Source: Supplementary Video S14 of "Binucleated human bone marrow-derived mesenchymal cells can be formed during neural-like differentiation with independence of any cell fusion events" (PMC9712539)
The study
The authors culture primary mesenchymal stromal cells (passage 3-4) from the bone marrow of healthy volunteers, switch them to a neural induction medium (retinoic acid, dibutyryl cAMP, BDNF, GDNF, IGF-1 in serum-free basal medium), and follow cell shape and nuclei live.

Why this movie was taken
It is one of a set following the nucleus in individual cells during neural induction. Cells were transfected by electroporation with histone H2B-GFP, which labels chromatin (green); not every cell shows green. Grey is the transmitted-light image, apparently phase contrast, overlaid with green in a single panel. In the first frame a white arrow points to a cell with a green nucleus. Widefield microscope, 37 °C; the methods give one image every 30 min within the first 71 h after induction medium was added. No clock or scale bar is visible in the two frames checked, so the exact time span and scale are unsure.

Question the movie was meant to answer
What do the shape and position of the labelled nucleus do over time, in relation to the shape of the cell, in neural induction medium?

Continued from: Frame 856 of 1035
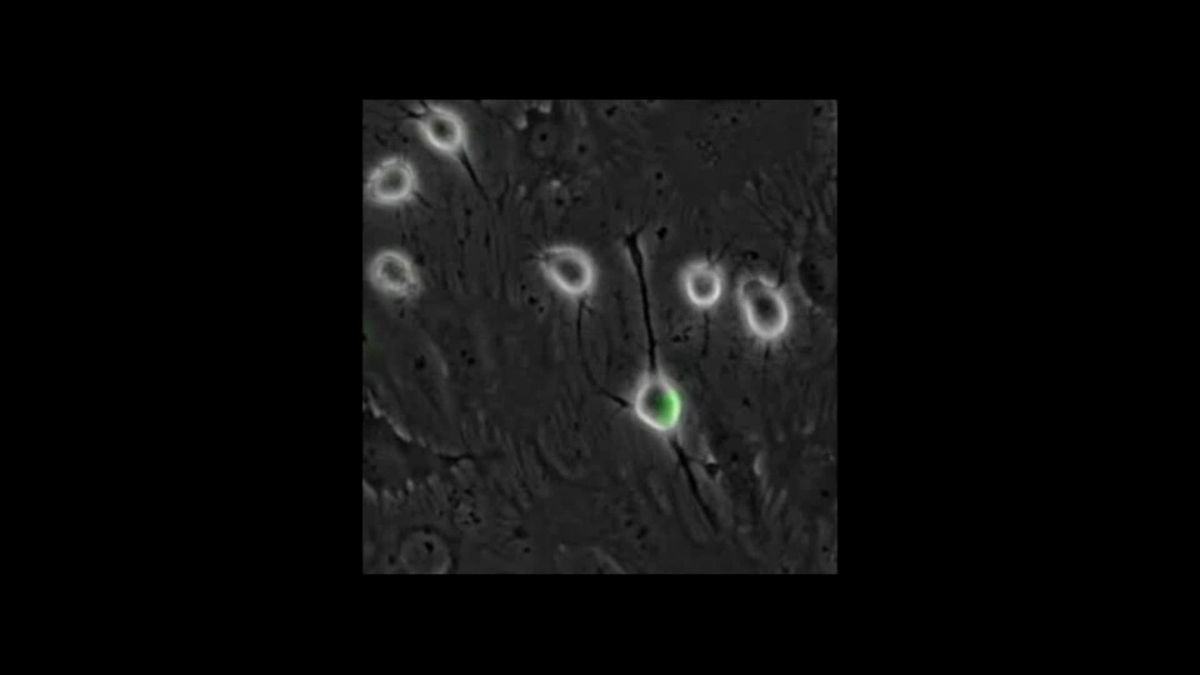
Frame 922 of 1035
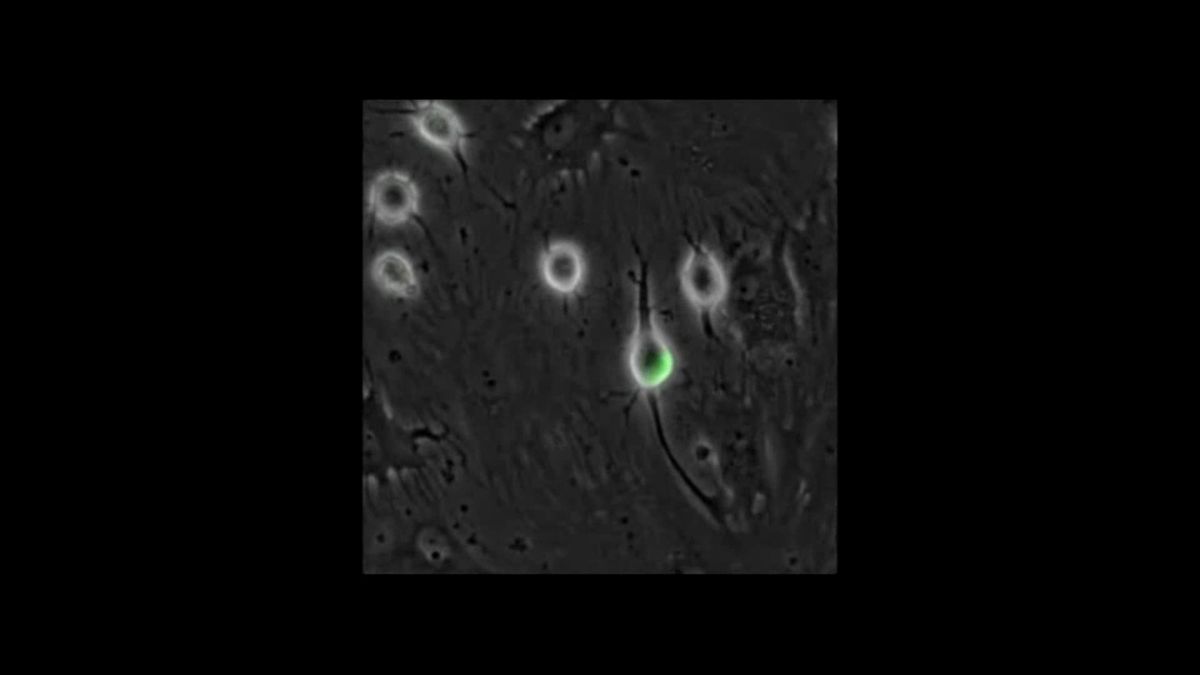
The labelled cell shuttles along its axis rather than migrating steadily. Its body moves back up, down again, then up once more, while the lower shaft's far end stays nearly anchored and the shaft pays out into a long bowed strand. The upper process thickens into a tapered trunk as its distal part forks, thins and fades, so cytoplasm is probably being redistributed into its base. This reversal weakens my comparison with directed somal translocation; shifting tension between anchored arms fits better.

The H2B-GFP chromatin stays a single half-moon and slips from the flank toward the lower corner, opposite the broad upper base but beside the lower shaft. It does not enter either process.

The long left branch and the oval neighbour's curved process part early, so no lasting connection formed; that neighbour rounds, while the labelled cell regrows only short forked spikes. The lobed round cell smooths, rings itself with spikes, then abruptly flattens, exposing an apparent nucleus and granules. Beside it, a round cell stretches into a bipolar oval.

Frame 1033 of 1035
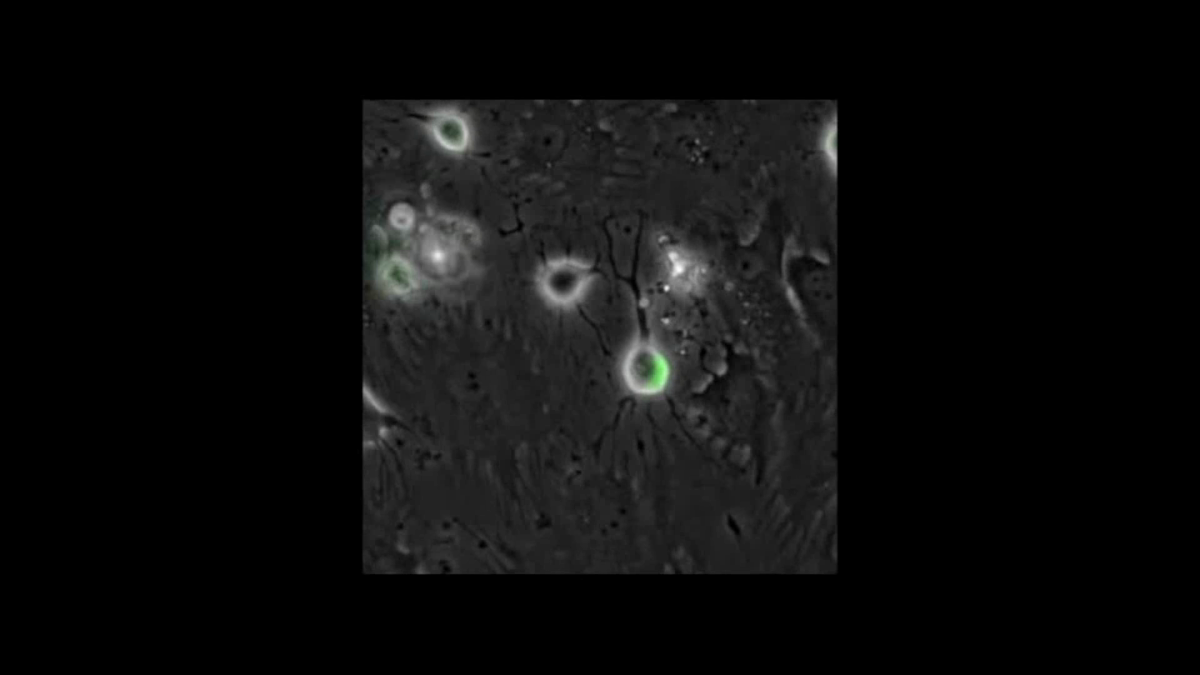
The labelled cell ends the movie still remodelling, with its chromatin intact and pressed to one flank. Its body drops toward the lower arms and rounds, drawing the upper trunk into a thin shaft, while the long lower shaft shortens to a stub. The upper shaft then thickens and forks into two long branches, and fine processes fan out below, probably new actin- and microtubule-based outgrowth. H2B-GFP chromatin slips from the lower corner back to the side as a half-moon with a straighter inner face, and enters no process. Overall, nuclear position and shape change in both round and branched states. The widest travel came in the earlier round state and had already slowed before branches formed, so branching itself did not start the slowing.

The oval neighbour keeps short processes, then abruptly becomes bright granular debris, most likely by lysis. At the edge of the field, a spiky cell flattens into a star, then swollen, bubble-like bodies occupy its place, suggesting death, although drifting debris is possible. A flat cell beside the labelled one contracts into scallops, and another above contracts and respreads, so reshaping remains reversible in survivors.

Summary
Mesenchymal stromal cells hold shape and nucleus through adhesion and cytoskeletal tension. Induction medium probably lowers that tension, so cells retract, round and later rebuild processes, each on its own schedule. The movie has no clock; it holds 130 separate images, each shown for about 8 frames, so at 30 min per image it spans about 64 h and 100 frames are roughly 6 h.

The labelled cell began as a branched spindle with an oval nucleus (frame 1). It rounded by about frame 25, and its nucleus became a crescent at the cortex. A thin upper process survived rounding and was reinforced around frames 109-178, giving a brief teardrop shape, then faded to a strand by about frame 217. The cell stayed round until after frame 658, while the nucleus moved around its edge. It became bipolar by frame 697, then multipolar, and from about frame 751 its body shuttled between opposing processes, still branched at frame 1033. Neighbours contracted, branched, respread or, late on, apparently died. The chromatin stayed one mass and the labelled cell did not divide.

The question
The movie answers this partly. In this one cell, the nucleus is oval and near the middle when the cell is elongated (frame 1), then becomes a peripheral crescent, bar, cap or half-moon after rounding (frames 25-67). Its widest travel is in the round cell (about frames 221-430), where its angle around the body changes by about 30 degrees between typical successive images and sometimes by over 100. Signal is too defocused to judge at about frames 430-500. Travel then falls to about 9 degrees per image while the cell is still round (510-658), and stays about 7 once it branches (700-1033), when the nucleus keeps to one flank and enters no process. Slowing therefore came before branching, and firmer adhesion may underlie both. The nucleus lay opposite the stronger process at frame 178 but toward it at frame 697, so position did not predict outgrowth. Strands kept their poles while the nucleus swung (frames 189-221), arguing against whole-cell turning there; later rocking, tilt and defocus limit claims about movement within the cell. The movie has no uninduced control; in related work, nuclei in non-induction medium did not change shape or form protrusions (PMC10848534).

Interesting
1. The nucleus sometimes fills a lobe, at times necked (frames 221-427), and an unlabelled round cell forms similar lobes (frame 697). Cortical constriction could squeeze the nucleus outward, or the moving nucleus could push the edge, as proposed for such cells (PMC10848534). I am moderately sure of the lobes, unsure of the mechanism. Confocal imaging of F-actin, myosin and lamin, with blebbistatin, would test it.

2. The labelled body shuttles along its processes while their far ends stay nearly fixed (frames 817-922). This suggests a tug-of-war between adherent arms. I am confident of the movement, less so of the cause. Laser-cutting one arm, with paxillin imaging, should show whether the body recoils.

3. Several round or branched cells flatten again in induction medium (frames 568-922), one of them with an oval nucleus visible; in companion Video S15 a labelled nucleus also flattens and elongates as its cell respreads. Rounding may be a reversible contractile state rather than commitment; the reversal is clear, its meaning for fate is not. RhoA activity and neural-marker reporters, followed through respreading with and without fresh dibutyryl cAMP, would separate contractility, fading induction and fate.

